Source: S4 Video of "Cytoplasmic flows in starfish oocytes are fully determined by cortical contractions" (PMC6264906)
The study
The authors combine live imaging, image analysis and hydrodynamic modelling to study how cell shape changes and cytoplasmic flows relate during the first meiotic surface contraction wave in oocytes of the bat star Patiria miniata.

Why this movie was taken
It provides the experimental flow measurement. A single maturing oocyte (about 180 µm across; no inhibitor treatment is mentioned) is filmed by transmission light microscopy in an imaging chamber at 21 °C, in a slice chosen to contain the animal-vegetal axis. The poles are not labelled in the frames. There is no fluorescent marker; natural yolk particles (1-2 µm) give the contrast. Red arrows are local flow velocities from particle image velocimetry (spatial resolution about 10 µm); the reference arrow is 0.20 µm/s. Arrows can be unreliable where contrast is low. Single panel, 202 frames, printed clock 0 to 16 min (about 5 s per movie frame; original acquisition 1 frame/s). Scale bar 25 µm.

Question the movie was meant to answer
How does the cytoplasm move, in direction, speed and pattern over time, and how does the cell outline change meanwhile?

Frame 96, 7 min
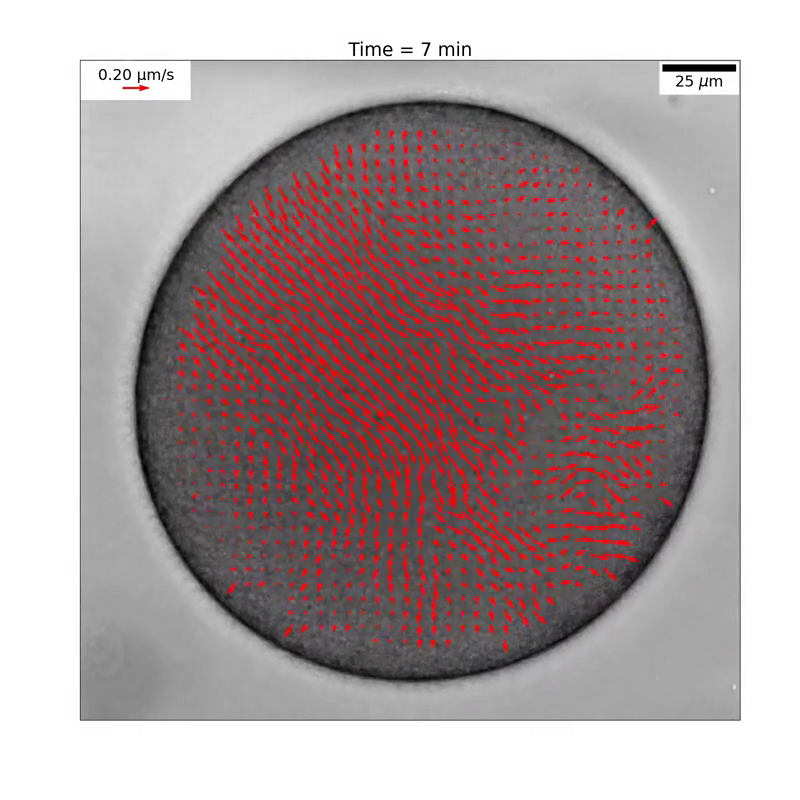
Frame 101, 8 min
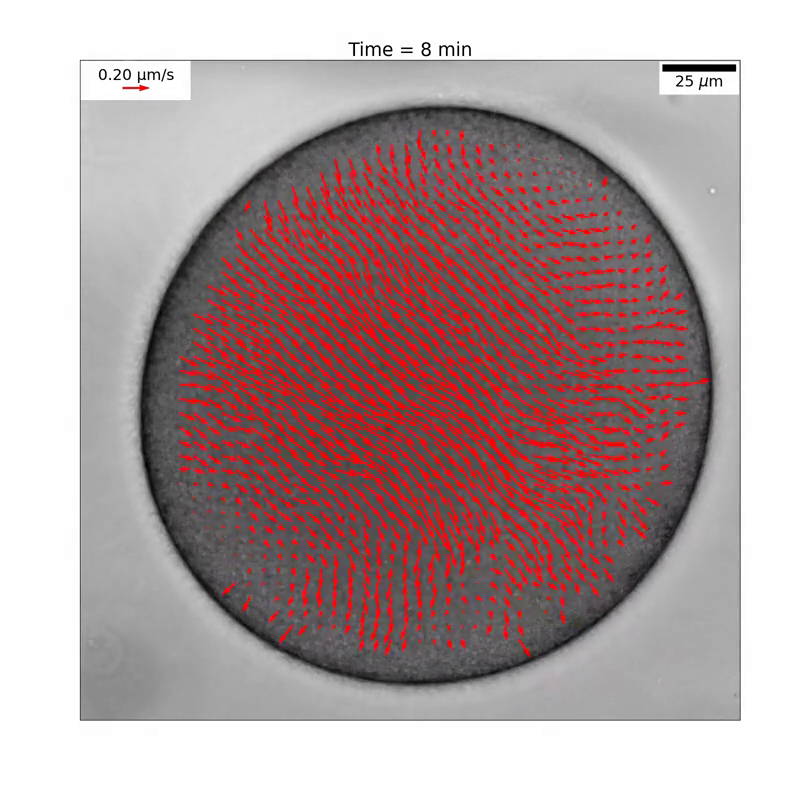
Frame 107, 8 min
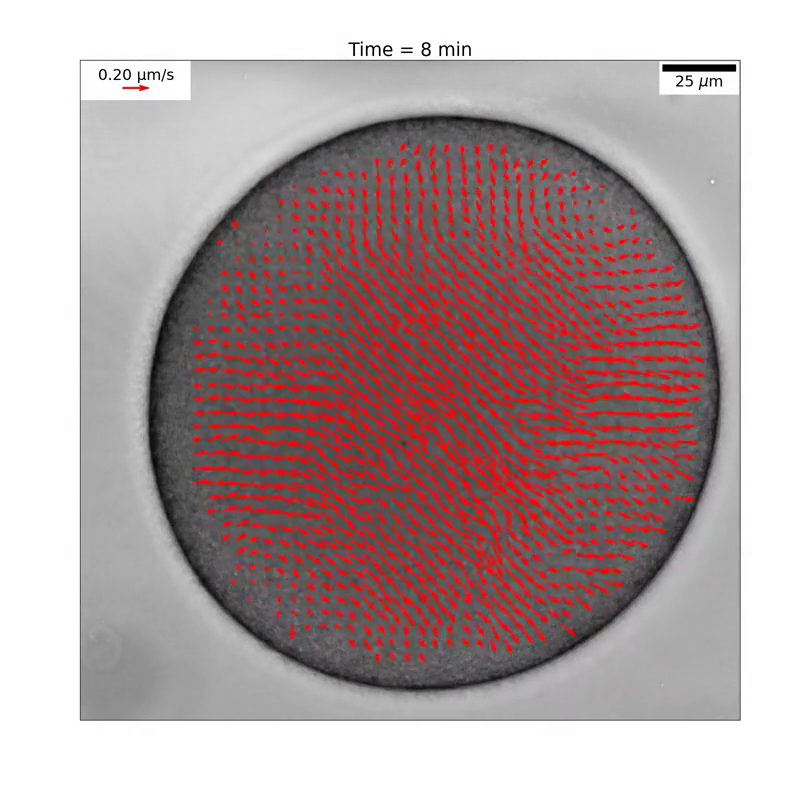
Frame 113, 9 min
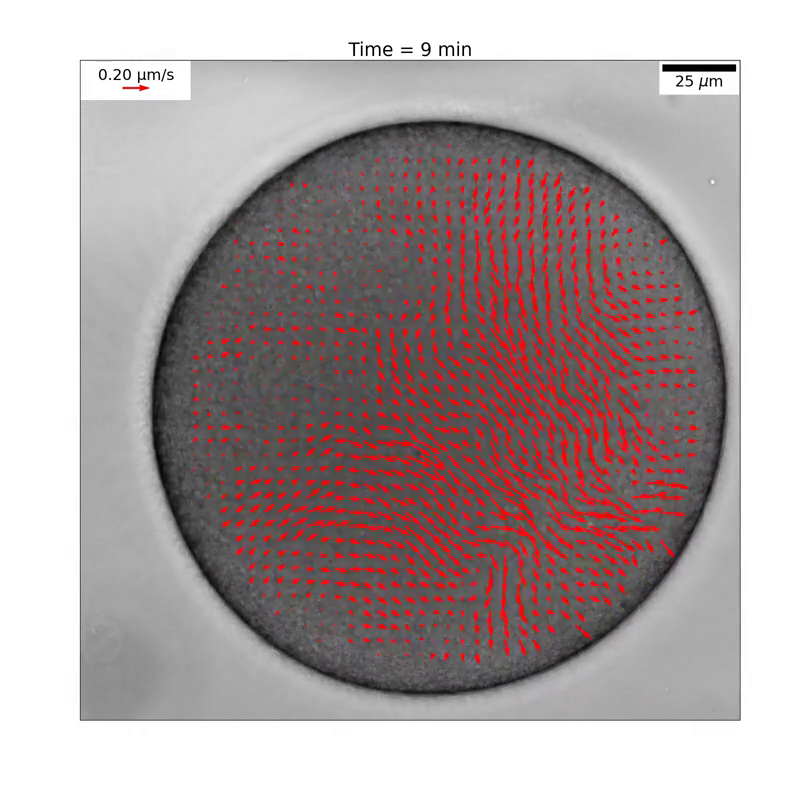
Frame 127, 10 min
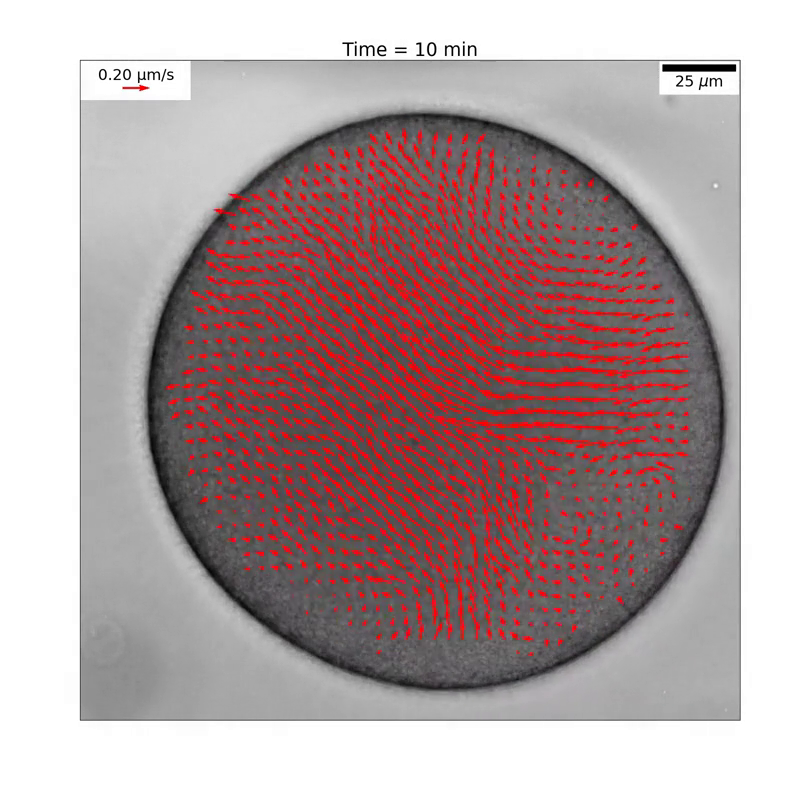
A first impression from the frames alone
A pocket of cytoplasm seems shielded from the stream, with an abrupt edge. Frames: at frames 96-98 the strong animal-ward stream drops sharply at the edge of a pocket a few tens of µm wide, where vectors are short and mixed. A similar weak pocket sits in the animal half at frame 127 while neighbouring yolk already runs vegetal-ward. Around frames 133-139 the pocket joins the fastest flow. Established: a uniform viscous fluid carries a smooth flow field, so a sharp edge inside it is not expected. Inference: the pocket may be stiffer or held in place, for example by spindle asters, an actin mesh or a residue of the nuclear region near the animal pole, and yield only under the strongest drive. Sparse yolk that degrades the velocimetry could give the same edge. A real mechanical shelter would protect the spindle site and would be missing from a uniform-fluid model.

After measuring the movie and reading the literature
The sheltered cytoplasm pocket is a measurement dropout
A patch near the animal side of a starfish egg cell briefly seems to stand still in the arrow movie, but re-tracking an arrow-free film of the same cell shows it flowing with its surroundings, so the gap is most likely an error of the automatic flow measurement.

During the first meiotic surface contraction wave the starfish oocyte's cytoplasm streams to the animal pole and back. The first reader saw an animal-side pocket that seemed to stand still at frames 96-98 and 127, and suggested a stiff or anchored region protecting the spindle.

One test did not fully succeed. Short-lag velocimetry on the arrow-free film gave larger errors in this patch (19 of 27 pairs), but not reliably more dropped arrows (7 of 27). The authors' original images and filters are unavailable, so the exact failure at frame 98 cannot be rerun.

The hole in the drawn arrows is real but fleeting: relative arrow ink is 0.94, 0.36 and 1.01 at frames 97, 98 and 99. At frame 127 it is milder (0.71) and lies elsewhere.

S3 Video shows the same cell without arrows. Averaged re-tracking gives flow running through the pocket. Measured over predicted speed, the prediction coming only from outside, is 1.08-1.19 near frame 98 and 0.94-1.05 at frame 127 in 9 of 9 settings each. Over the wave, 21 of 23 time points lie between 0.87 and 1.20; the two exceptions fall at flow reversal, when speeds are near the noise. An artificially frozen disk was reported as still, so a strong shelter would have been seen. In a second oocyte, S6, the matching patch follows the stream at its fastest times but deviates both ways at slower ones.

Some results point the other way. Residuals are larger inside the pocket, ratios are 0.87-0.88 at four time points in frames 113-128, and S4 Fig at 10 min plots tiny measured arrows near the animal pole where the model's are longer. Slowing of 10-20% is therefore not excluded.

The likely weakness is that image pattern is lost faster here: before the wave, correlation at a 24-frame lag is 0.51 against 0.66, and the authors' arrows are noisier, while texture strength is not reduced. A low-correlation animal patch occurs in 3 of 3 oocytes, in S9 only after its nucleus disappears. That the patch is the old nuclear region is inference from Fig 2B.

The source paper warns of velocimetry problems in low-contrast regions. A contractile actin network in the nuclear region is known, so the idea was reasonable, but strong shelter is contradicted in the two oocytes tested. What remains is a small lead: faster scrambling of animal-side texture, cause untested.

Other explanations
1) Strong mechanical shelter (actin mesh, asters, nuclear residue), about 0.02. For: location; a contractile actin network is known there. Against: speeds match the smooth prediction, a frozen disk would be detected, the hole lasts one frame.
2) Peak locking or zero bias with no local cause, about 0.2 as the main mechanism. For: axis-aligned arrows and block edges; short-lag fields are patchy over the whole cell; dropout was not reliably concentrated in the patch. Against: chronic arrow noise is localised to this region.
3) Sparse yolk or low contrast, about 0.08. For: the authors name it in general. Against: texture rms is not lower there (4.34 vs 4.17).
4) Mild real slowing of 10-20%, about 0.05. For: ratios 0.87-0.88 at 4 time points in frames 113-128, and S4 Fig B, where at 10 min the two measured arrows nearest the animal pole on the axis are tiny while the model's are longer. Against: frames 99-104 show the opposite sign (1.12-1.20), and those S4 Fig arrows come from the same PIV.

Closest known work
PMC6264906 (source, opened): same cell and flow; warns of PIV problems in low-contrast areas and reports uniform-fluid flow; leaves the patch undescribed. PMC5788506 (opened, passages): contractile F-actin network in the starfish nuclear region after nuclear envelope breakdown; possible structure, no wave-flow measurement in the passages read. PMC5636809 (opened, passages): cdk1-cyclinB from the nucleus guides the wave; no internal flow map in those passages. PMC7698887 and PMC5688094 (abstracts only): peak-locking bias; active diffusion in Drosophila oocytes. Left as new: only the faster loss of image pattern at the animal side.

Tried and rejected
Strong shelter: rejected by re-tracking and frozen-disk control. Low contrast: no reduction in texture rms. Reproducing the dropout with short-lag PIV: only partly, higher error but not reliably more dropout (a first, longer version in a check returned no output). S6 first scan gave an implausible displacement at frame 420 and was replaced by a shorter-lag version with controls. S9: correlation was higher, not lower, at the nuclear site in the two early windows (0.596 vs 0.571, 0.340 vs 0.260), then lower (0.179 vs 0.338, 0.146 vs 0.249); not usable for a shelter test.

